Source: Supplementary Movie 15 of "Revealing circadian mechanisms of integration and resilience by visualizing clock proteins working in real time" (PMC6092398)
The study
The authors use high-speed atomic force microscopy (HS-AFM) to watch single molecules of the purified cyanobacterial clock proteins KaiA and KaiC (Synechococcus elongatus), and ask whether their interaction depends on KaiC's phosphorylation state.

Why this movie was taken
It is one of a set of four, each with a different KaiC phosphomimic. Here it is KaiC-AE, which mimics KaiC phosphorylated on T432 but not S431 (S/pT). KaiC hexamers are immobilized on AP-mica with the C-terminal (CII) side up, and unlabelled KaiA is in solution (1 µM in the matching figure, without ATP). There is no fluorescence: the dark-to-bright orange scale shows surface height, brighter being taller. In the analysis, bound KaiA was scored by eye as a bright spot on a hexamer. Single panel, 10 frames per second, printed clock 0 to 9.9 s. An opening title card overlies the first image. A scale bar is present but its value is not clearly legible in the frame seen.

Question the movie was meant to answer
Does KaiA interact with this KaiC phosphomimic, and if so, where and for how long?

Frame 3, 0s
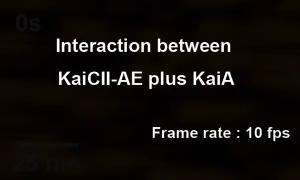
The system is the core of the cyanobacterial clock, reduced to two purified proteins. KaiC is a hexamer of two stacked rings, CI and CII. From other work, CII phosphorylates itself first on T432 and then on S431, and later loses the phosphates in the same order, completing a roughly daily cycle. KaiA, a dimer, drives the phosphorylation phase by binding the C-terminal tails that project from CII, which favours an exposed A-loop conformation and promotes autophosphorylation and nucleotide exchange.

KaiC-AE cannot make this journey: alanine at 431 and glutamate at 432 hold it in a mimic of S/pT, the state reached early in phosphorylation, when KaiA should still be helping. With CII facing up, its tails are accessible to KaiA from solution, and each landing should appear as a taller spot on a hexamer. The experiment asks whether KaiA docks on this state, where, and how long it stays before leaving.

At clock 0 s the binding state cannot be judged. Faint, streaky relief behind the title card suggests protein on the mica, but neither hexamer outlines nor bound KaiA can be resolved, so this frame cannot serve as an unbound baseline.

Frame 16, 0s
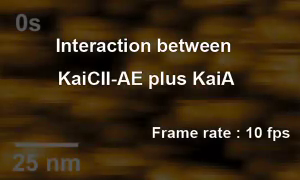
The proteins did not change: the clock still reads 0 s, and the overall brightening is the title fading from one still image, so it does not report KaiA arriving.

What becomes readable is how KaiC-AE sits on the mica. Rounded, raised bodies crowd together, separated by low gaps that are probably bare mica. Against the 25 nm bar, many are roughly 12 to 20 nm across, somewhat broader than the 10 to 12 nm expected of a KaiC hexamer, as tip broadening would produce. They are therefore probably individual hexamers, some merging with neighbours. Crowding should help hold them in place while leaving the upward CII tails free for KaiA.

A few bodies have slightly taller patches, but with the image still dimmed and streaked along the scan lines, these could be bound KaiA, uneven hexamer height or scanning noise. Only a spot that appears and then leaves on one hexamer would settle it.

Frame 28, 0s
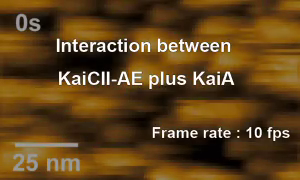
KaiC-AE and KaiA have not moved on: this is still the single scan at 0 s, brightening evenly as the title fades, with every body and gap keeping its place. The taller patches persist only because the same image is being shown, so they say nothing about how long KaiA stays bound.

The clearer relief does show that the protein layer is uneven. Some bodies stand tall, a few with a compact higher spot, while others of similar width are lower and dimmer. The tall ones could be hexamers carrying KaiA and the low ones bare KaiC-AE, but tilted or partly dissociated hexamers would look similar. Free KaiA diffuses far too fast to be imaged in a 0.1 s scan, so only molecules held by KaiC or the mica should register. A KaiA that lands or leaves mid-scan could leave a cut-off streak, though tip noise can do the same.

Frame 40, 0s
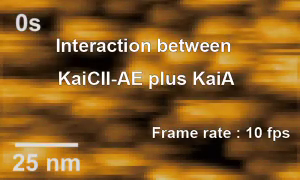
KaiC-AE and KaiA are still caught in the same 0 s scan. The last of the dimming lifts evenly and every body keeps its shape and neighbours, so no KaiA has landed or left and residence time remains unmeasured.

At nearly full contrast, one tall body in the lower half stands out: it is about 25 to 28 nm long but only about 8 nm deep, and its upper edge is cut straight along a scan line. A single KaiC hexamer should be rounder and narrower, so this is probably two adjacent hexamers, or protein whose height changed abruptly while the tip was crossing it. KaiA arriving or leaving mid-scan could do that, but so could a hexamer shifting on the mica or a tip jump, and one image cannot separate them. If KaiA is responsible, later scans should show a compact spot coming and going there while the hexamer beneath stays put.

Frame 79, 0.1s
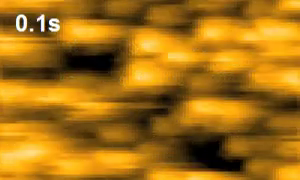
KaiC-AE hexamers stay put through this first real time step. The two deep gaps and the main bodies around them keep their places, so the mica is holding the proteins firmly enough to follow individual hexamers. The whole image is brighter than under the title, so absolute heights cannot be compared across this step, and the general rise is not KaiA binding.

The elongated body in the lower half has lost its straight-cut edge and is now rounder and about 10 nm deep, with its highest part toward one end. The cut was therefore probably a brief scanning interruption or height jump, while the protein itself remained. Its length still suits two neighbouring hexamers.

Compact tall spots stand on the cluster beside the upper gap, where KaiC was already tall. They are candidates for KaiA held on CII tails for at least one scan, but uneven hexamer height fits too. One small spot there has an abrupt side edge, more like a tip jump than a landing. No arrival or departure is clear yet.

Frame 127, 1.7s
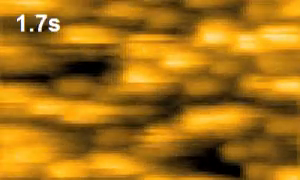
KaiA now appears to exchange on KaiC-AE within about a second. Beyond the cluster beside the upper gap, one hexamer carries a tall spot from 0.1 to 1.1 s that is gone by 1.4 s, leaving a lower round body in place. Its outer neighbour gains a spot by 0.3 s and loses it by 0.9 s. A hexamer that stays put while its height rises or falls fits KaiA binding and releasing its CII tails better than fixed height differences do.

The elongated body resolves into two lobes at 0.3 s, supporting two adjacent hexamers. By 0.6 s the near lobe is lower and the low neighbour beside it taller; that site then flickers and streaks. KaiA may have hopped or been replaced by another molecule, but hexamer movement is possible.

In the cluster, two spots persist, while the uppermost flattens by 1.7 s, perhaps another release. Some hexamers stay low throughout, probably bare, so occupancy is partial.

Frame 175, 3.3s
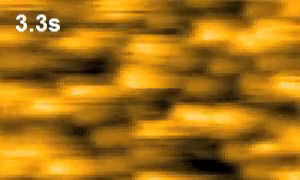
KaiA keeps exchanging on KaiC-AE, and neighbouring hexamers behave independently. Beyond the low hexamer under the upper gap, one drops from tall to low between 1.7 and 1.9 s. In the cluster, the outer spot lasts until 2.3 s and is gone at 2.4 s. Near the lower edge, another falls between 2.9 and 3 s. Each leaves a round body that stays low through 3.3 s, as expected if KaiA leaves while KaiC remains anchored.

Binding also goes the other way. The near lobe of the elongated pair, low since about 0.5 s, is tall again from 2.3 s and stays so through 3.3 s, a probable KaiA stay of about a second. The long-low hexamer below the upper gap rises at 3.1 s, streaked, and carries a cut-off spot at 3.3 s, perhaps because KaiA is landing mid-scan. The uppermost cluster hexamer was tall again at 1.9 s, so its flattening at 1.7 s was not a lasting release; it then streaks at intermediate height and is tall at 3.3 s.

The cluster's inner spot has persisted since 0.1 s, so occupancy ranges from subsecond to over 3 s. Six tails per hexamer could allow rapid replacement there, which height cannot distinguish from one long-bound KaiA.

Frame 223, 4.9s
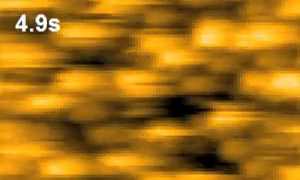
KaiC-AE itself now looks unstable at one site. Between 3.3 and 3.5 s the near lobe of the elongated pair disappears in about one scan while still tall, leaving a gap as deep as the others, and this gap persists through 4.9 s. KaiA release should leave the lower hexamer behind, as it did here between about 0.5 and 2.2 s, so a whole hexamer has probably detached or shifted, perhaps with KaiA on it. The mica therefore does not anchor every hexamer firmly, and the earlier flicker here may partly have been hexamer movement. The remaining lobe stays tall until about 4.2 s, drops by 4.4 s and partly rises again, streaked, by 4.9 s.

Elsewhere KaiA probably keeps binding. Two well-separated hexamers, the outer one in the cluster and one near the lower edge, each rise from bare to tall between 3.5 and 3.6 s and are still tall at 4.9 s, suggesting stays of at least 1.3 s. The cluster's inner hexamer, tall since the start, is low and round from 4.6 to 4.8 s and tall again at 4.9 s. That fits release after about 4.5 s of occupancy, by one KaiA or several in turn, then rebinding to the same set of tails within about 0.3 s.

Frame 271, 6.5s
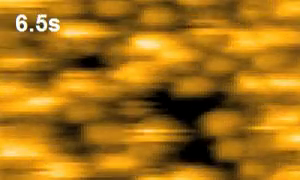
KaiA probably released KaiC-AE beside the central gap, and this is one of the clearer cases because the hexamer beneath stays. The pair's remaining lobe, streaked at 4.9 s, is tall from 5 to 5.6 s, weaker at 5.7 and 5.8 s, streaked at 5.9 s, and from 6 s is a low, smooth, round body like the bare hexamers nearby. That suggests rebinding of over half a second, then release.

The hexamer across the gap also loses height by 5.9 s, then streaks at 6.2 and 6.5 s, perhaps as KaiA binds and leaves faster than a scan, though a loose hexamer would streak too. Beyond the upper cluster, one hexamer loses its compact spot by 5.1 s, regains it by 5.9 s, loses it at 6.2 s and has it again at 6.3 s. It never sinks to the height of the bare hexamers, so KaiA may be exchanging there too fast for a clean bare state to be caught. These opposite changes argue against a whole-image height shift.

The lost hexamer has not been replaced. The gap widens as its neighbours drop, probably because lower proteins hide less mica from the tip, with perhaps a slight shift of the remaining lobe.

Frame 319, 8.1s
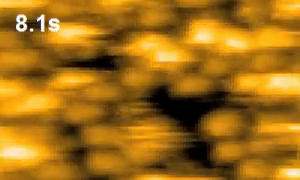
KaiA keeps exchanging on KaiC-AE, and three releases now leave the hexamer beneath in view. The cluster hexamer between the upper and central gaps is tall at 6.5 s, carries a compact spot from 6.6 to 6.8 s, fades and from 7.3 s is a low, round body through 8.1 s. Near the lower edge, one hexamer that had been tall since the start flickers at 6.6 to 6.8 s and is low from 6.9 s, ending more than 6 s of occupancy, by one KaiA or several in turn. Its neighbour, tall since 3.6 s, holds a spot until 7.5 s and is low by 7.8 s, after about 4 s.

The streaking hexamer across the central gap shows both fast and slower behaviour. It carries a compact spot from about 7.2 to 7.7 s, flattens and streaks again at 8.1 s. That suggests a KaiA stay of about half a second between briefer contacts, although a rocking hexamer could also streak.

Beyond the cluster, two neighbours gain spots by 6.7 s, streak or fall around 7.3 to 7.5 s, and are both tall again at 8.1 s, probably through rebinding. The pair's remaining lobe stays low throughout, so a hexamer that probably bound KaiA earlier can stay bare for over a second. The lost hexamer's site stays empty.

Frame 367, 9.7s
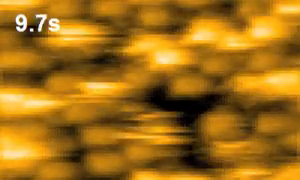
KaiA still exchanges rapidly on KaiC-AE as the movie nears its end. Beside the upper gap, one hexamer loses its height between 8.4 and 8.5 s, in the same scan step in which its neighbour toward the central gap gains a spot. The first stays low and round. The second holds its spot through 9.3 s, weakens at 9.4 to 9.6 s and is tall but cut off mid-hexamer at 9.7 s, through a brief release and rebinding or an interruption of the tip. KaiA may have hopped between adjacent tails at 8.5 s, but separate release and binding within 0.1 s, or a small shift of the hexamers, could also fit.

Two hexamers that had been bare since the start, bordering the lower gap, begin to rise at 9.2 s and stay raised and streaked until 9.7 s. KaiA is probably making repeated short contacts there, so a long-bare hexamer can still bind. The low hexamer below the cluster also rises from about 8.8 s, is tallest at 9.4 s and is low again at 9.5 s, probably another short visit. The streaking hexamer is mostly tall from 8.3 to 8.9 s, then lower and streaked again.

The pair's remaining lobe stays low and the lost site empty. Overall, the S/pT mimic probably binds KaiA repeatedly on its exposed CII side, with stays from subsecond to seconds. Without a KaiA-free comparison here, hexamer motion could explain some flicker.

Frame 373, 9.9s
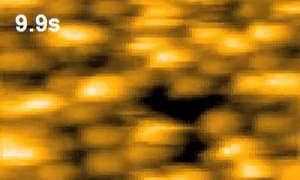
KaiA is still exchanging on KaiC-AE in the last two scans, most clearly on the two adjacent hexamers beside the lower gap that began to rise at 9.2 s. Only partly raised or streaked at 9.7 s, they are taller at 9.8 s and carry compact spots at 9.9 s. After half a second of flicker, KaiA has probably settled on both long enough to be scanned cleanly, but how long it stays cannot be known because the movie ends.

The hexamer cut off mid-scan at 9.7 s is fully tall at 9.8 and 9.9 s, so KaiA is held there at the end, either continuously or after a rapid rebinding. The streaking hexamer across the central gap becomes one more compact, tall body, though its edge is still cut, so brief binding and a rocking hexamer remain possible.

The low hexamers bordering the central gap stay low and the lost site stays empty. The movie thus supports repeated, partial KaiA occupancy of the S/pT mimic, but cannot show whether its phosphorylation state sets these residence times without the other mimics.

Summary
KaiC hexamers carry the clock's phosphorylation cycle. From other work, KaiA binds the tails projecting from CII and promotes phosphorylation. KaiC-AE is held in a mimic of the early S/pT state, so here KaiA can bind and leave but cannot advance the cycle.

Once the title clears, crowded hexamers lie on the mica at two main heights, probably bare and KaiA-bound. Compact tall spots come and go while the round bodies beneath stay. One site loses its spot by 1.3 s, and a cluster hexamer tall for most of the first 7 s is low from 7.3 s. Others regain height, suggesting rebinding. Apparent stays range from subsecond to over 6 s: one hexamer near the lower edge is tall until 6.5 s and bare from 6.9 s. Another hexamer probably detached at 3.3 to 3.5 s, leaving a lasting gap. Its partner stayed mostly tall until 5.8 s and was low from 6 s. Beside the lower gap, two long-bare neighbours begin to rise at 9.2 s and carry compact spots at 9.9 s.

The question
Yes for interaction, probably; partly for where and how long. KaiA appears to bind this mimic repeatedly and reversibly. The best evidence is height falling to one common bare level with the hexamer still in place, for example at 2.9 to 3 s, 6.5 to 6.9 s and 7 to 7.3 s. Heights rise as sharply at 3.5 to 3.6 s. Binding is partial: the hexamers that could be followed are tall a little over half the time.

The study's companion movies support this reading. KaiC without its C-terminal tails, filmed with KaiA, shows essentially one height, though at only 1.25 scans per second. The doubly phosphorylated mimic DE is mostly at one height with occasional tall visitors, while the unphosphorylated mimic AA is almost all tall. Hexamer motion alone therefore does not easily explain the two heights here, and occupancy probably depends on phosphorylation. Display scales may differ and each mimic is one movie, so this is a comparison of patterns.

"Where" is answered only to the CII face, because individual tails are not resolved. "How long" is approximate: 0.1 s scans miss quick exchange, one KaiA may replace another unseen, and several sites stay tall for the whole 9.9 s.

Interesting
First, hexamers differ in apparent occupancy. One bordering the central gap and one beyond it toward the lower edge never become tall, while several others stay tall almost throughout. Bare ones might have hidden tails, damage or the wrong face up; chance is possible, since the pair beside the lower gap was bare for 9 s and then rose. Fairly sure of the difference, unsure of its cause. Test: score every hexamer over minutes against a random-binding model, then wash KaiA out and back in.

Second, a hexamer disappears at 3.3 to 3.5 s, while tall and so perhaps still carrying KaiA. It may have been dislodged by the tip or destabilized because ATP was absent; in solution, KaiC without ATP is monomeric (PMC3823767). Fairly sure it left, unsure why. Test: vary tip force, ATP and KaiA separately and compare loss rates.

Third, between 8.4 and 8.5 s one hexamer loses height in the same scan step in which its neighbour gains a spot. KaiA could transfer between nearby tails, which crowding would favour. This is one coincidence, so independent events or a small hexamer shift remain possible. Test: compare paired events at different hexamer spacings, and with tail-deleted KaiC.

